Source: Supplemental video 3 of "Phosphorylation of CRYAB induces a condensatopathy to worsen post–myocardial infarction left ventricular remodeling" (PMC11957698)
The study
The authors examine CRYAB (αB-crystallin), a chaperone protein abundant in heart muscle cells, and how phosphorylation at serine 59 affects its behaviour in cells and in the heart after myocardial infarction.

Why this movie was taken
It is part of a light-controlled (optoDroplet) assay in living HEK293A cells, imaged 24 hours after transfection. The construct is full-length wild-type CRYAB fused to mCherry and Cry2, a plant protein that responds to blue light. Red is mCherry and shows where the fusion protein is. The 488 nm laser (10% power) activates Cry2 and the 561 nm laser images mCherry, on a confocal microscope with a 40x oil objective at 37°C. Single panel, red channel only. The paper's analysis compares 0 and 300 s of blue light; the movie's exact frame interval and duration are not stated, and no clock is printed. Scale bar 20 µm.

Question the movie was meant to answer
Does the distribution of the CRYAB fusion protein in the cells change during blue-light exposure, and if so, how?

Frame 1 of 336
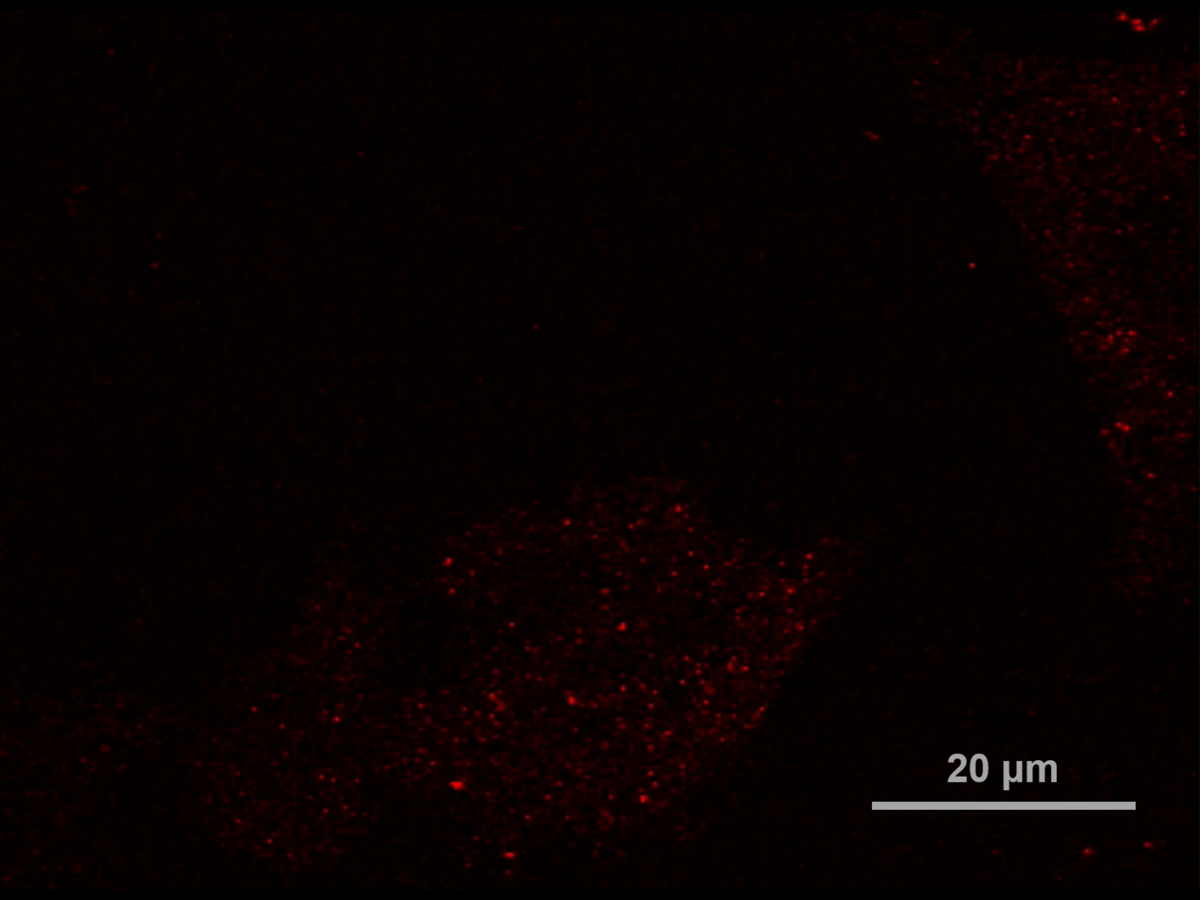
These HEK293A cells express CRYAB, a small heat-shock chaperone that binds partly unfolded proteins and keeps them from aggregating. From other work, CRYAB's folded core and flexible ends assemble into large oligomers that exchange subunits, and Ser59 lies in the N-terminal arm that helps control this assembly. Here each CRYAB carries mCherry, which reports its location, and Cry2, which self-associates within seconds of blue light. Light therefore adds extra contacts between chaperones that are already multivalent, testing how readily they condense. Because Cry2 can cluster somewhat by itself, CRYAB's own contribution must be judged against controls not shown here.

At the start, the fusion is mostly dispersed: a dim, finely grained mCherry signal fills the lower central cell, a fainter neighbour and a cell at the field's edge, while the dark areas hold no cells or cells expressing too little to see. Much of the grain may be noise at this low signal. A few brighter specks stand out, possibly pre-existing oligomer clusters, fusion protein in vesicles or early light-induced assemblies, since this frame may already include some 488 nm exposure. No large, round droplets are evident, so this serves as the baseline for any clustering.

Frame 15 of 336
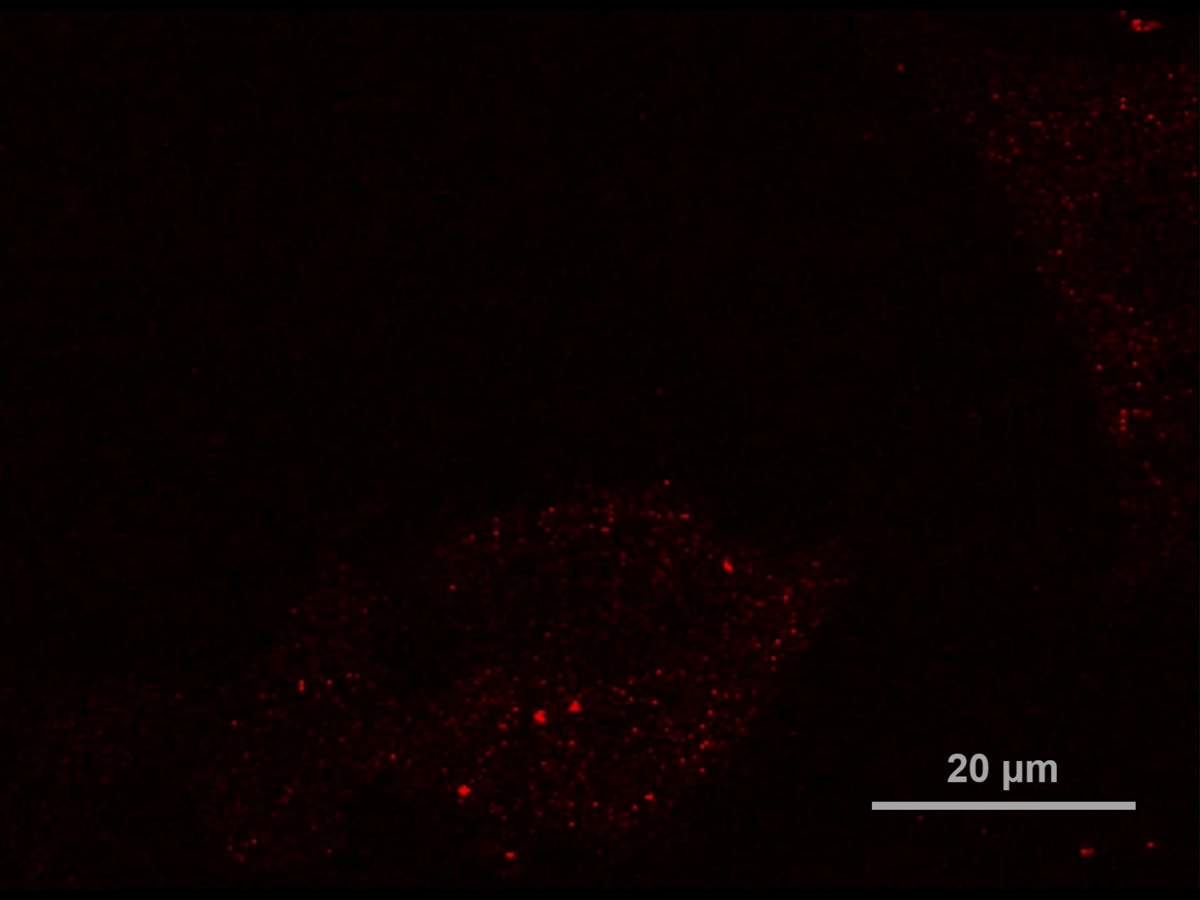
CRYAB fusion protein in the central cell is starting to gather into compact foci, as expected if light-activated Cry2 links CRYAB oligomers until they nucleate larger assemblies. Two bright foci, about 1 µm across, appear in the lower cytoplasm one after the other, and another appears near the upper side margin. A speck present at the start persists and becomes rounder, so it was a real assembly or vesicle rather than noise. Most of the fine grain does not keep its pattern, consistent with noise or fast-moving small oligomers.

The dispersed pool is not visibly depleted. Its signal dips by only about a tenth, in the first image update, and dips by as much in the edge cell, which forms no comparable foci; a shared imaging effect is the likelier cause. A dim oval, probably the nucleus, is easier to see, with the foci outside it. With so few foci, vesicles moving into the focal plane remain possible; continued growth or fusion would favour condensation.

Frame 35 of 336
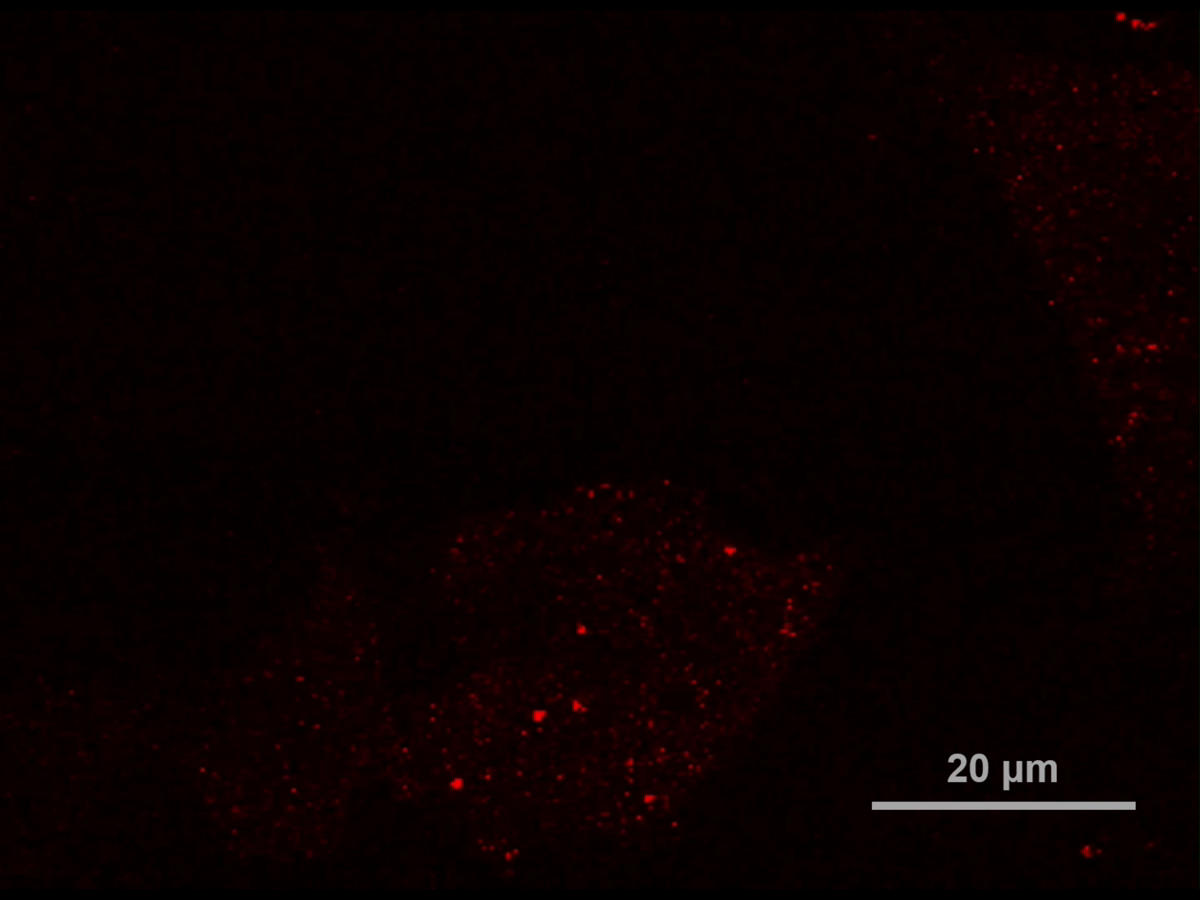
The foci of CRYAB fusion protein in the central cell prove to be lasting structures, but assembly is slow. The two neighbouring foci in the lower cytoplasm stay nearly in place, about 3 µm apart, and neither fuses nor clearly grows; one even looks smaller and less regular by the end. The focus nearer the lower edge and the one by the upper side margin shift by only about 1 µm, so crowded cytoplasm or attachment to cell structures probably restrains them.

One more focus becomes prominent, first as a faint spot that drops out and then returns brighter. This fits a small assembly recruiting fusion protein, or one drifting through the focal plane. It lies at or within the dim oval, so my earlier placement of all foci outside the presumed nucleus is less certain; it could sit above or below it.

The edge cell still lacks comparable foci, perhaps because its expression or light response differs. Persistence argues against noise, but without fusion or sustained growth, liquid-like condensation remains unproven.

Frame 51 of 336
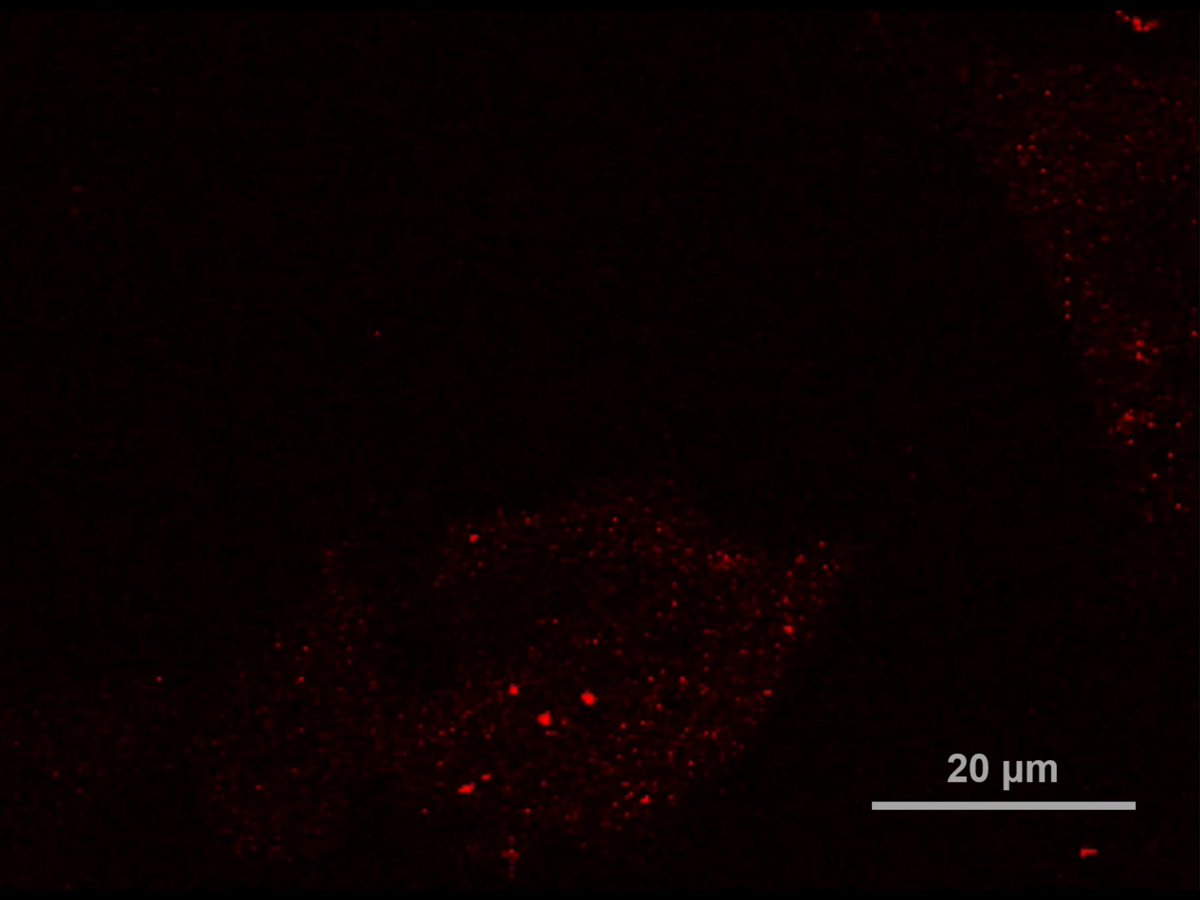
CRYAB fusion protein in the central cell is collecting at a few more cytoplasmic sites, while another focus leaves view. A third focus beside the lower cytoplasmic pair starts as a faint speck, brightens and then weakens slightly. A smaller companion also persists about 2 µm from the focus nearer the lower edge, and a speck on the cell's outer side strengthens over the last two updates. Light-driven Cry2 contacts seeding new CRYAB assemblies would explain these, though drift into the focal plane could too.

The pair member that had looked irregular is now rounder and brighter, so its apparent shrinkage was probably temporary or a focus effect. The pair stays unfused and moves apart, from about 3 to 4.1 µm and then back to 3.6 µm, which suggests independently mobile or loosely tethered assemblies.

The focus at the presumed nucleus fades away, so not every focus lasts. The one by the upper side margin becomes a diffuse patch in the last update, from loosening or slight defocus. The edge cell still shows only small specks, so condensation remains modest and uneven between cells.

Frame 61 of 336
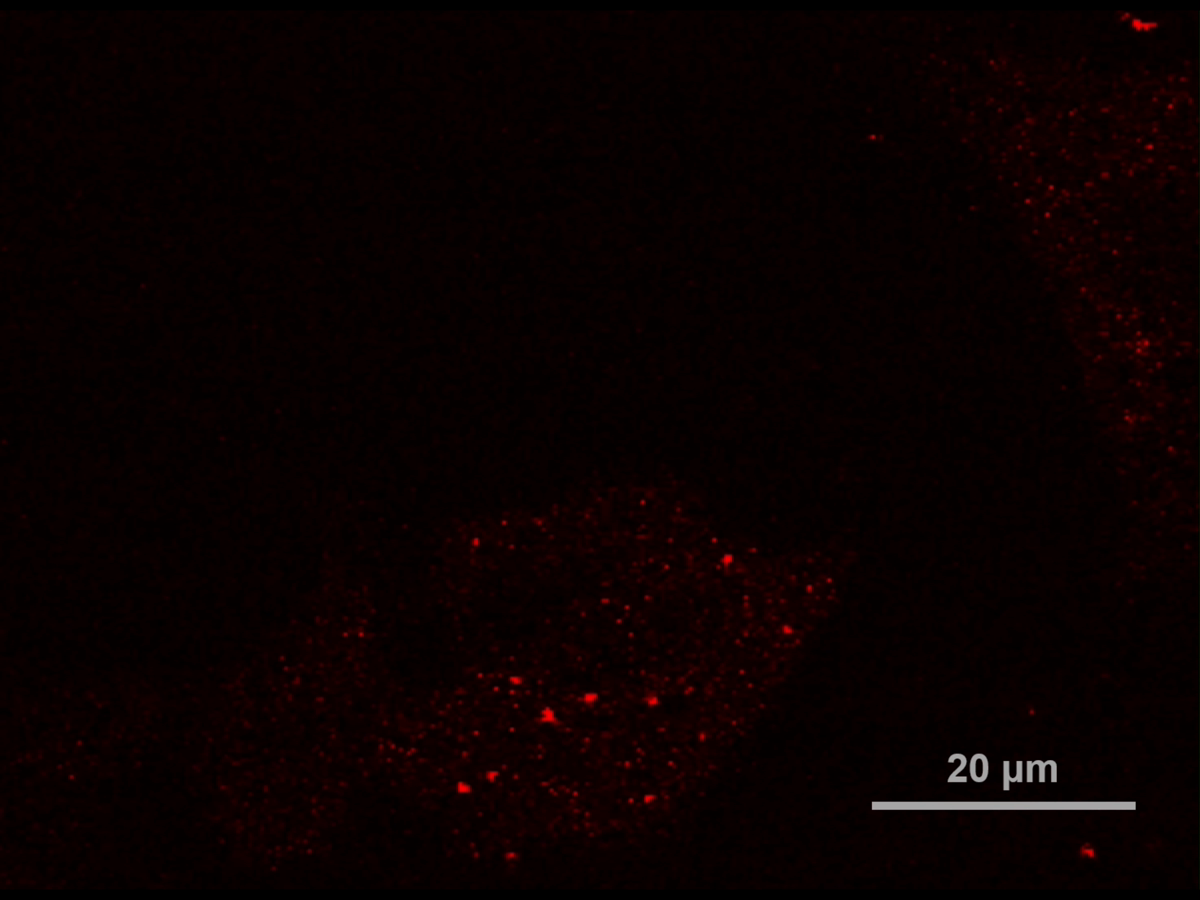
CRYAB fusion protein in the central cell is now concentrated at more sites, still as small, separate assemblies. A new focus stands out about 5 µm from the lower pair, on the side away from the third focus, and the small companion near the lower edge is brighter. Continued light-driven linking of CRYAB oligomers could explain both. The image is refreshed only once in this interval, so how fast they formed, or whether they drifted into focus, cannot be told.

The focus by the upper side margin is compact again where the diffuse patch was, so it had probably blurred out of focus or loosened and then re-formed at the same site. The focus on the cell's outer side also holds.

The pair remains unfused at about the same spacing, while one member looks irregular and the other and the third focus look smaller. The edge cell's brighter patches weaken. Focus number is therefore rising modestly, without clear growth or coalescence.

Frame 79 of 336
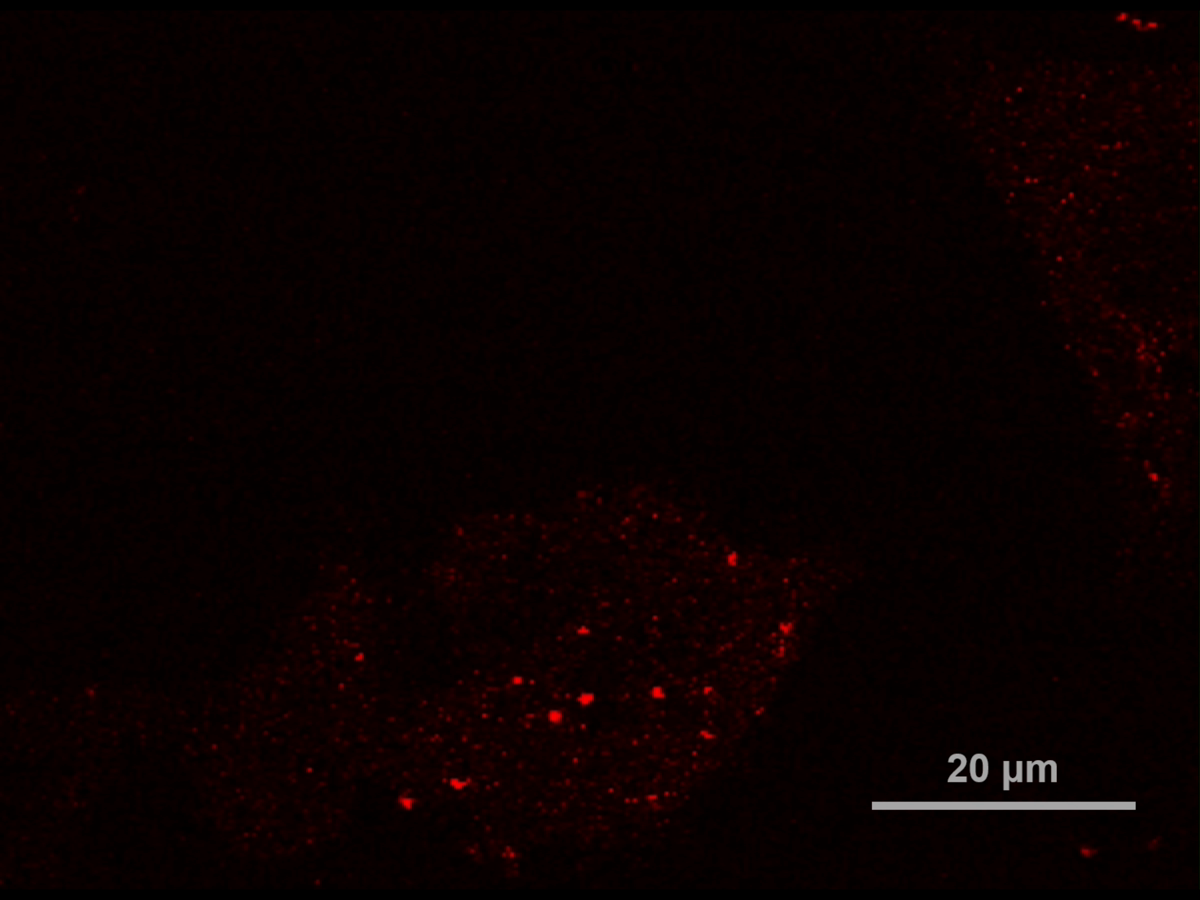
CRYAB fusion protein remains in small, separate assemblies in the central cell, but their sites turn over. Near the lower edge, the small companion drifts closer to its larger partner, from about 2.4 to 1.7 µm, and is then gone; the partner holds its place without clearly enlarging. Fusion is possible but was not seen directly, and loss from the focal plane would look the same. A new focus then appears abruptly about 4 µm farther out and persists, by local assembly or drift into focus.

The focus beside the lower pair nearly fades, then returns bright at almost the same place. Another emerges at the edge of the presumed nucleus, where an earlier one had faded. The pair closes from about 3.4 to 2.7 µm, so its earlier separation was probably just constrained jitter.

The fainter neighbour gains a small focus that holds its site and brightens over three updates, so clustering is not confined to one cell. The edge cell shows a small focus too, but only in the latest image, so its persistence is untested.

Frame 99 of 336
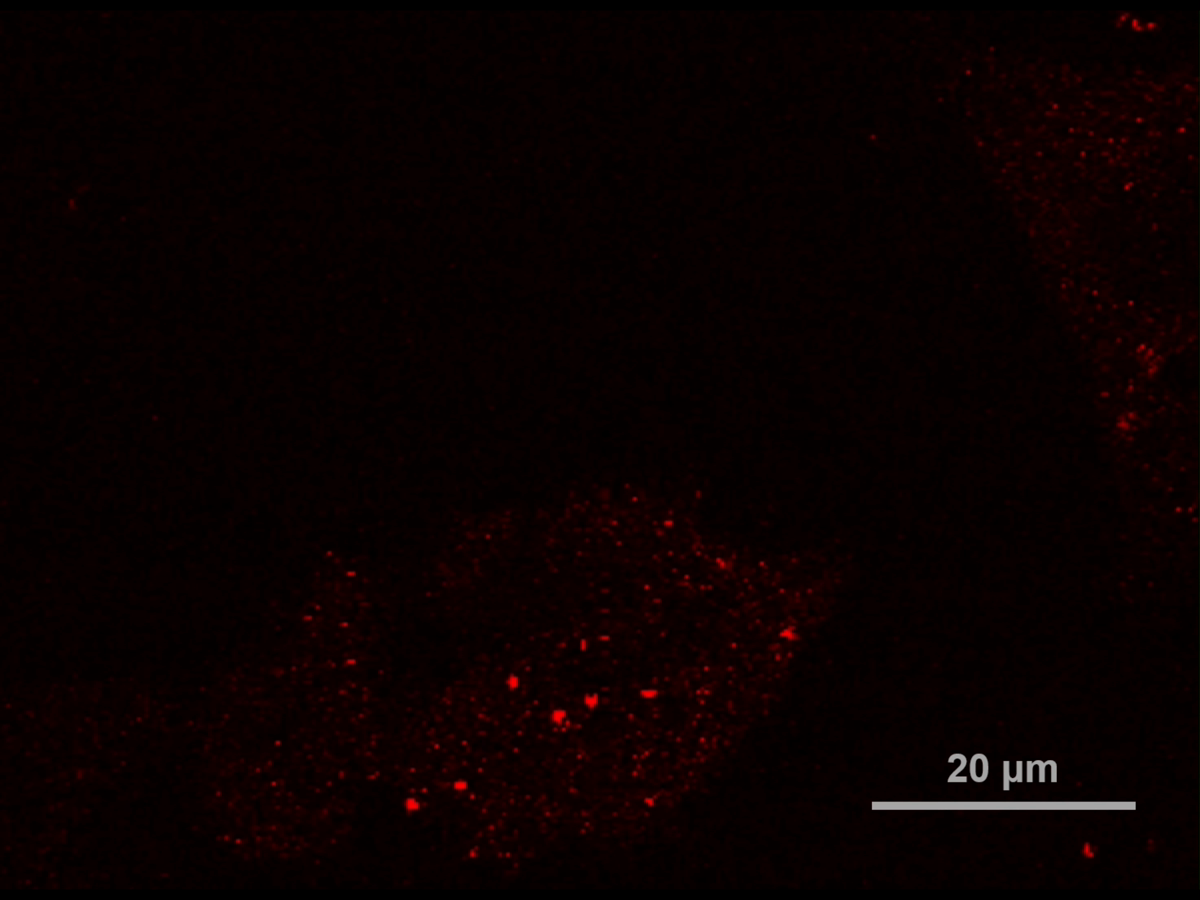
The central cell now seems to keep a stable core of CRYAB assemblies while weaker sites come and go. The lower pair, the third focus beside it, the focus on the pair's other side, the one on the cell's outer side and the two near the lower edge all persist. The pair jitters between about 2.2 and 3 µm and the lower-edge foci stay about 4 µm apart, with no contact or fusion. This restrained motion suggests they are tethered or caged by crowded cytoplasm.

The third focus ends brighter, but it fluctuated on the way, so steady recruitment is not established. Foci change between round, notched and flattened outlines; at this size, movement during scanning could produce that, so shape says little about fluidity.

The focus by the upper side margin weakens, the one at the presumed nucleus shrinks, and a spot on the opposite upper margin appears only briefly. Disassembly or focal drift could explain these losses. The fainter neighbour keeps its focus throughout, while the edge cell's does not last, so lasting clustering is seen in two cells but not in the edge cell.

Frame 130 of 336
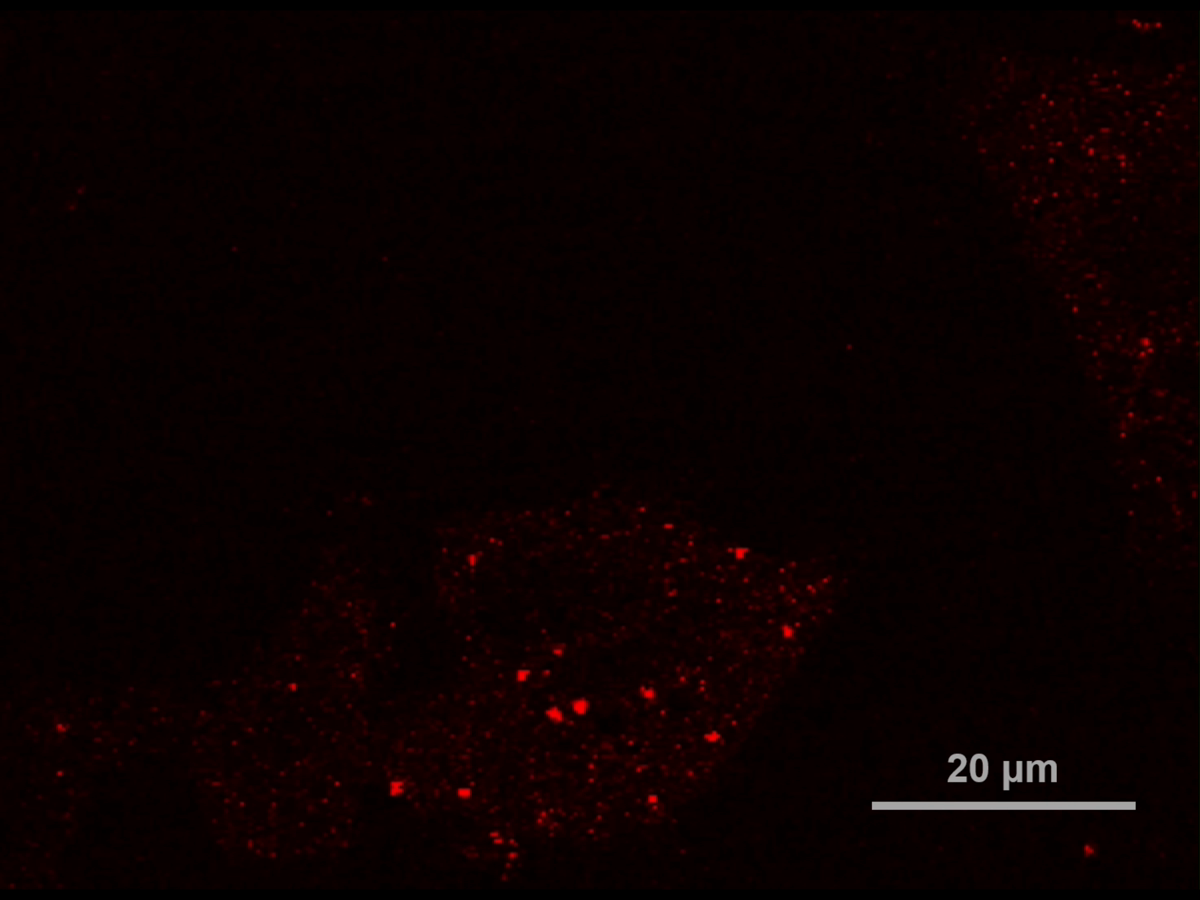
The CRYAB assemblies in the central cell are becoming more numerous while the established ones stay small, so continued light-driven linking appears to favour new sites over growth of a few large droplets. The focus by the upper side margin, weak before, is bright again early and then persists, so that loss was temporary. Foci also strengthen on the opposite upper margin and along the lower outer margin, and another reappears at the edge of the presumed nucleus. Local recruitment of fusion protein is likely, but drift into focus could add to the count. The spot I called brief on the opposite upper margin has a successor at about the same place, so that site may be recurrent.

The lower pair closes from about 2.7 to 2 µm without merging, while the lower-edge foci separate from 4 to about 5 µm. Opposite movements argue against general coalescence and fit local jostling or tethering. The third focus nearly vanishes and recovers, probably through focus change. The fainter neighbour's focus brightens and fades, with a second one toward its upper end for a few updates. The edge cell still has mostly fine specks.

